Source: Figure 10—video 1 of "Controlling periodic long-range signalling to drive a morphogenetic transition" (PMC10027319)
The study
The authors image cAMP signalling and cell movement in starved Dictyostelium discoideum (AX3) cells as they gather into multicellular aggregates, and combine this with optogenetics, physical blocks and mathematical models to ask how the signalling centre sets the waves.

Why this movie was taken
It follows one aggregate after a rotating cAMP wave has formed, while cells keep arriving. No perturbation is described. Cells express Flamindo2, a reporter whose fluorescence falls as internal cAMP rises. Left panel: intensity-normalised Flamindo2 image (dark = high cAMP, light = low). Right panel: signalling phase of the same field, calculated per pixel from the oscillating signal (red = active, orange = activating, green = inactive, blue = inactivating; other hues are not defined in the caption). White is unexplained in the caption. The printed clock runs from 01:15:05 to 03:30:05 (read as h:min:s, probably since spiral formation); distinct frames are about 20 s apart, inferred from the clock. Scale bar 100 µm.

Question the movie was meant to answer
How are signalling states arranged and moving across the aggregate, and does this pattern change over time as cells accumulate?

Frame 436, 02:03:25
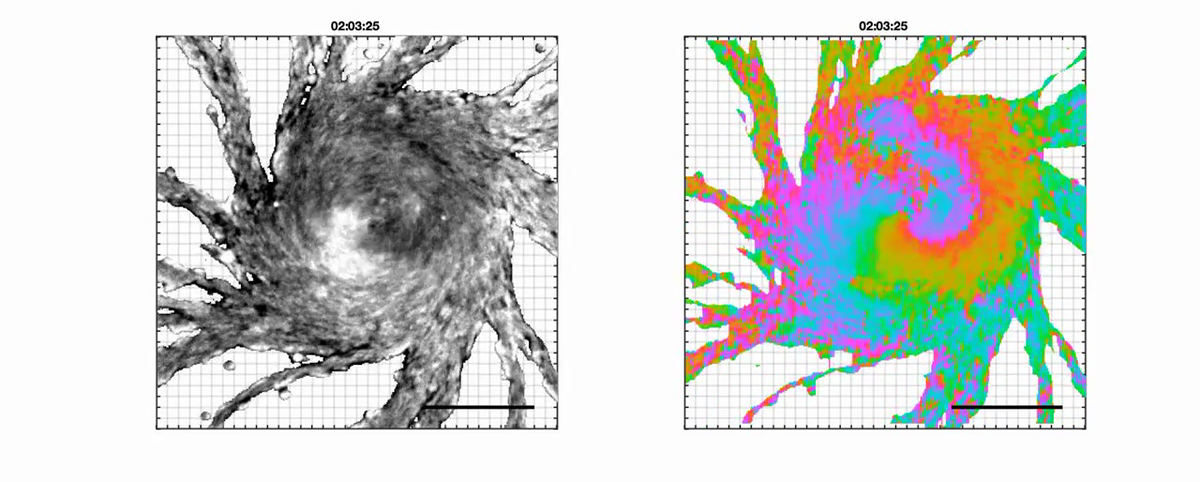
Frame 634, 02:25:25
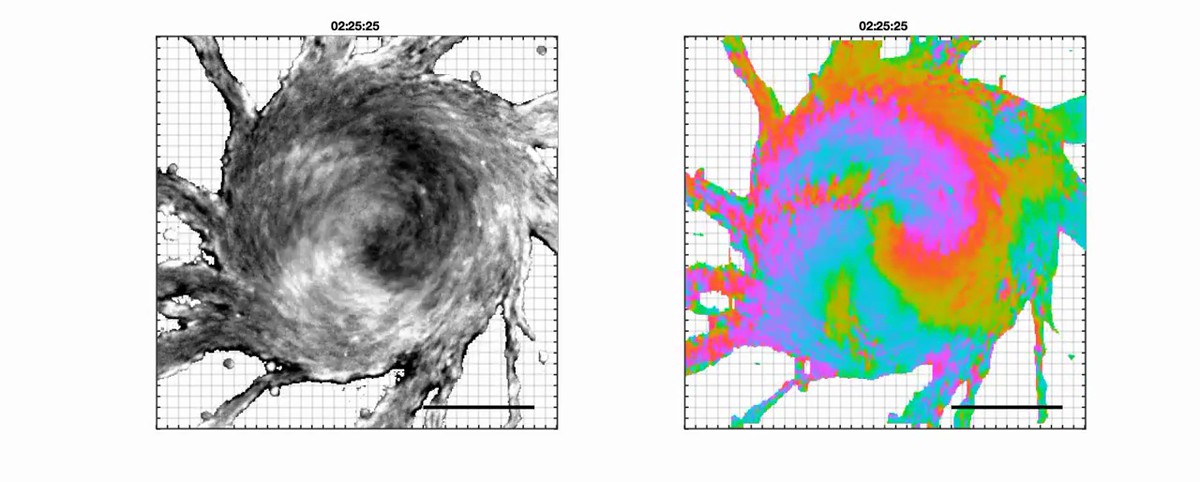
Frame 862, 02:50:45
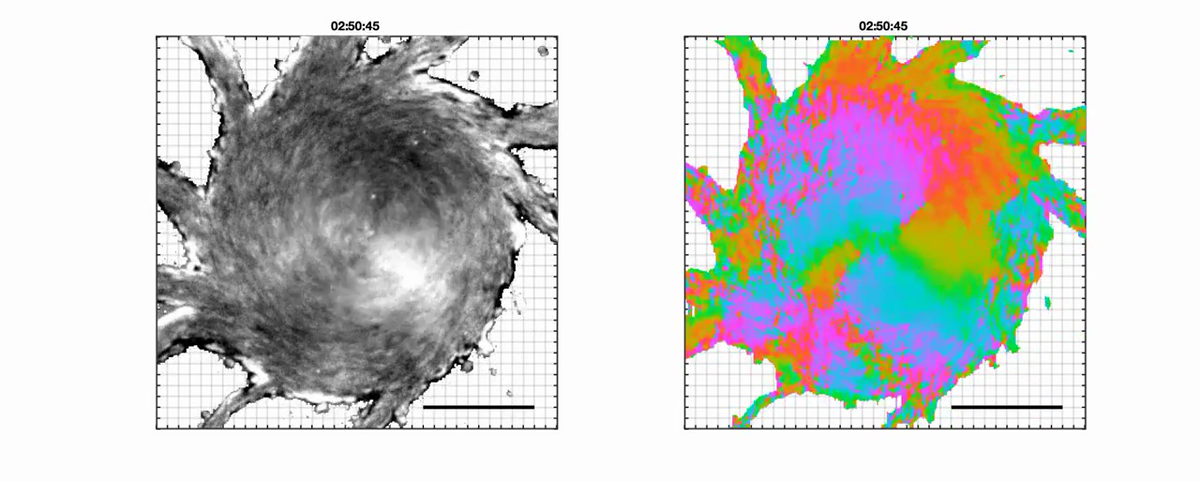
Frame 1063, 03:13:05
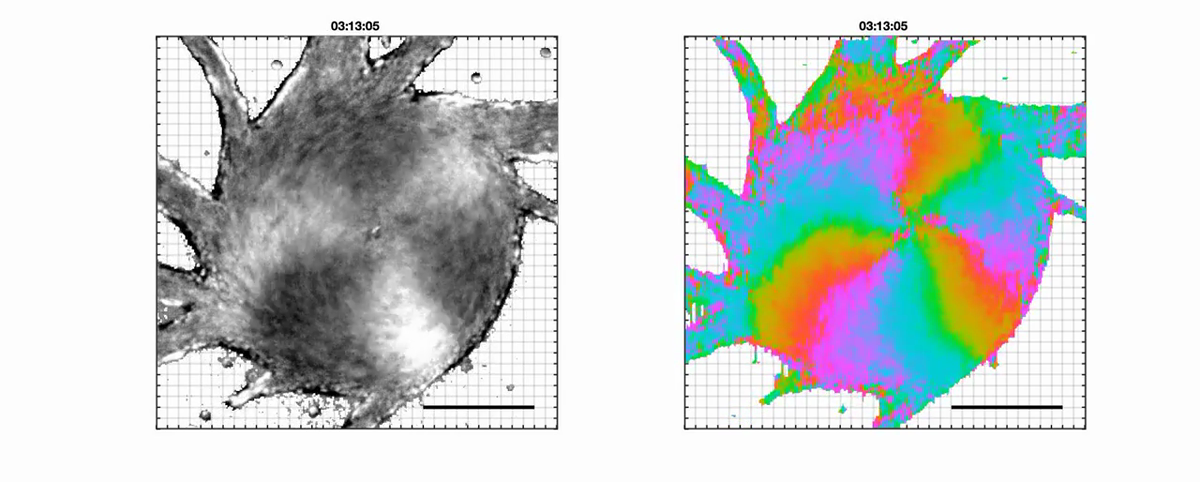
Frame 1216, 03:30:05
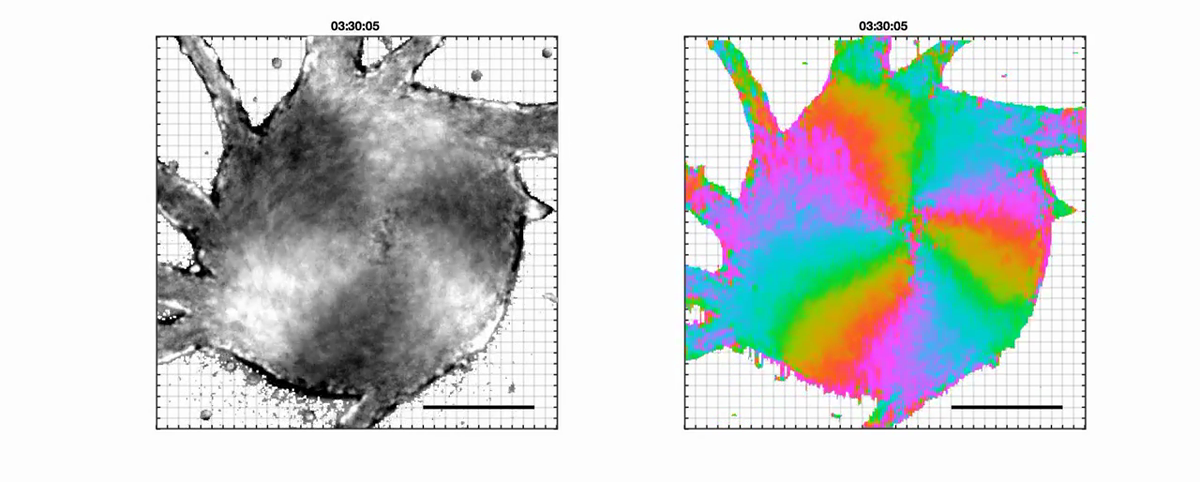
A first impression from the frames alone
An unperturbed wild-type mound switches from a one-armed to a lasting three-armed cAMP rotor. Seen: one clockwise arm orders the phases at frame 862. The front is broken and extra crescents are present by frames 868-938. By about frame 973 three same-handed arms meet near one hub, and they persist to the last frame. The cycle count around the centre therefore rises from 1 to 3, and the balancing opposite-handed ends leave through the mound's edge (notes). Known: extra arms are reported in tgrB1/tgrC1 mutant aggregates (PMC6478855). Inference: this is a change of state, because it outlasts several firing cycles. The count passes two only briefly and does not settle there.

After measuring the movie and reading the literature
One-armed cAMP spiral becomes a lasting three-armed one
In the one undisturbed slime-mould mound filmed, a single rotating cAMP wave gives way to three arms that turn together about three times more slowly, so cells still fire about every 3 to 4 minutes; the source paper itself reports this switch.

This mound's switch was tested in one of one mound; whether it repeats could not be tested. A possible new reading of the hub did not pass its own control and is kept only as a weak lead.

A starving Dictyostelium mound is organised by a rotating cAMP wave. The reader reported that this undisturbed wild-type mound goes from one arm to three and stays there. That is correct, and it is the stated result of the source figure.

I counted firing cycles around circles centred on the hub. In raw Flamindo2 at 50 µm the count is one in 48 of 48 frames of 721-862, two in 11 of 12 frames of 901-934, and three in 80 of 82 frames from 973 to the end, 27 min or seven to eight firing cycles. The authors' phase map agrees late. Raw angular patterns, with no temporal phase, turn three-fold too, so these are not harmonics. Cells still fire every 3-4 min, so the arms turn about three times more slowly, as the paper states.

Two details refine the claim. The count rises from outside in: three at about frame 910 at 90 µm but only about 1010 at 30 µm. Two extra same-handed cores are seen approaching the original from about 60 µm. One opposite-handed pair was caught near 60 µm; that the balancing ends leave through the edge was not tracked. Second, the authors' map shows extra outer arms before 862 (62 of 78 frames at 70 µm), but raw phase shows them in 0 to 25 of 78 frames depending on method. The cause of the switch is untested here.

The other movies opened end before this stage or saturate; the three Figure 4 movies remain one-fold by the same angular measure.

The paper describes patches from 2 to 3 h, three stable waves from 3 h, both rotation periods, and kymographs. The nearest independent paper opened shows tgrB1/tgrC1 mutant aggregates going from one to 4-5 arms.

The paper calls the hub uncorrelated, without a singularity. I find exactly three same-handed cores in 68 of 76 late raw frames. Shuffling real hub traces in time gives this in 6-16% of frames for a 25 µm hub but 62-79% for a 12 µm hub. A large disordered hub is disfavoured; a small one, which fits the paper, is not. Original images of several mounds would be needed.

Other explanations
1) Harmonics made by the phase calculation: rejected; mode 3 dominates raw patterns with no temporal phase and the firing period stays 3-4 min. About 1%.
2) Filter, blur or drift artefact: rejected; three raw methods and the authors' map agree on -3 at 50-90 µm, and the same raw measures give -1 at 50 µm earlier. About 2%.
3) Brief breakup without a new state: rejected in the movie (27 min); the paper's kymographs run to 4 h.
4) One abrupt switch from a clean single arm at 862: weakened by the phase map and by the outside-in timing, but the narrow raw band supports a clean arm. About 25%.
5) Uncorrelated (chimera) hub as the paper says, rather than three separate cores: not excluded. A desynchronised hub of 12 µm radius gives three defects almost as often as the data. About 70%.

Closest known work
PMC10027319 (source, opened): the same mound, the same one-to-three switch, the same slowing; lacks only defect counts and inward tracks. PMC6478855 (opened): nearest independent paper; a tgrB1-/tgrC1- aggregate goes from one to two to 4-5 arms in images 15 min apart, representative of 10 experiments; differs by mutant and arm number. Siegert & Weijer 1995 (not opened; cited by the source for multi-armed spirals in aggregates). PMC6345914 (opened): rotational waves in a loose mound with Flamindo2; no arm switch in the passages read. PMC3861886 (opened): review of scroll waves in mounds; no arm switch found. PMC3732196 (abstract only): multi-armed spirals in a model neuron network. PMC13710842 (opened): multi-armed bands of migrating chemotaxis-deficient cells; a different phenomenon. Totz et al. 2018, chimera spirals (not opened). Left as new: only the measured outside-in order and inward core tracks in one mound, and a size limit on any uncorrelated hub.

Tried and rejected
Defect counts with an eroded mask lost the hub (net about -0.6 where the circle reads -1): discarded, redone unmasked within 110 µm. A first null with noise of my own choosing gave 7-12%; it was too favourable and is replaced by the real-trace surrogates of a check. Hub phase coherence does not decide: 0.57-0.65 within 8 µm late, while a smooth charge-3 rotor gives 0.19 after the same blur; at 24-40 µm 0.86-0.88 against 0.94. In the authors' map the hub phase advances slowly (5.6-7.6 min per apparent cycle within 25 µm, against 3.7-4.2 in raw), which favours a disordered hub. Nearest-defect steps do not separate data from noise (median 1.8 µm in both at 5 px). Period shortening near frame 901 is seen in one mound and was not pursued.

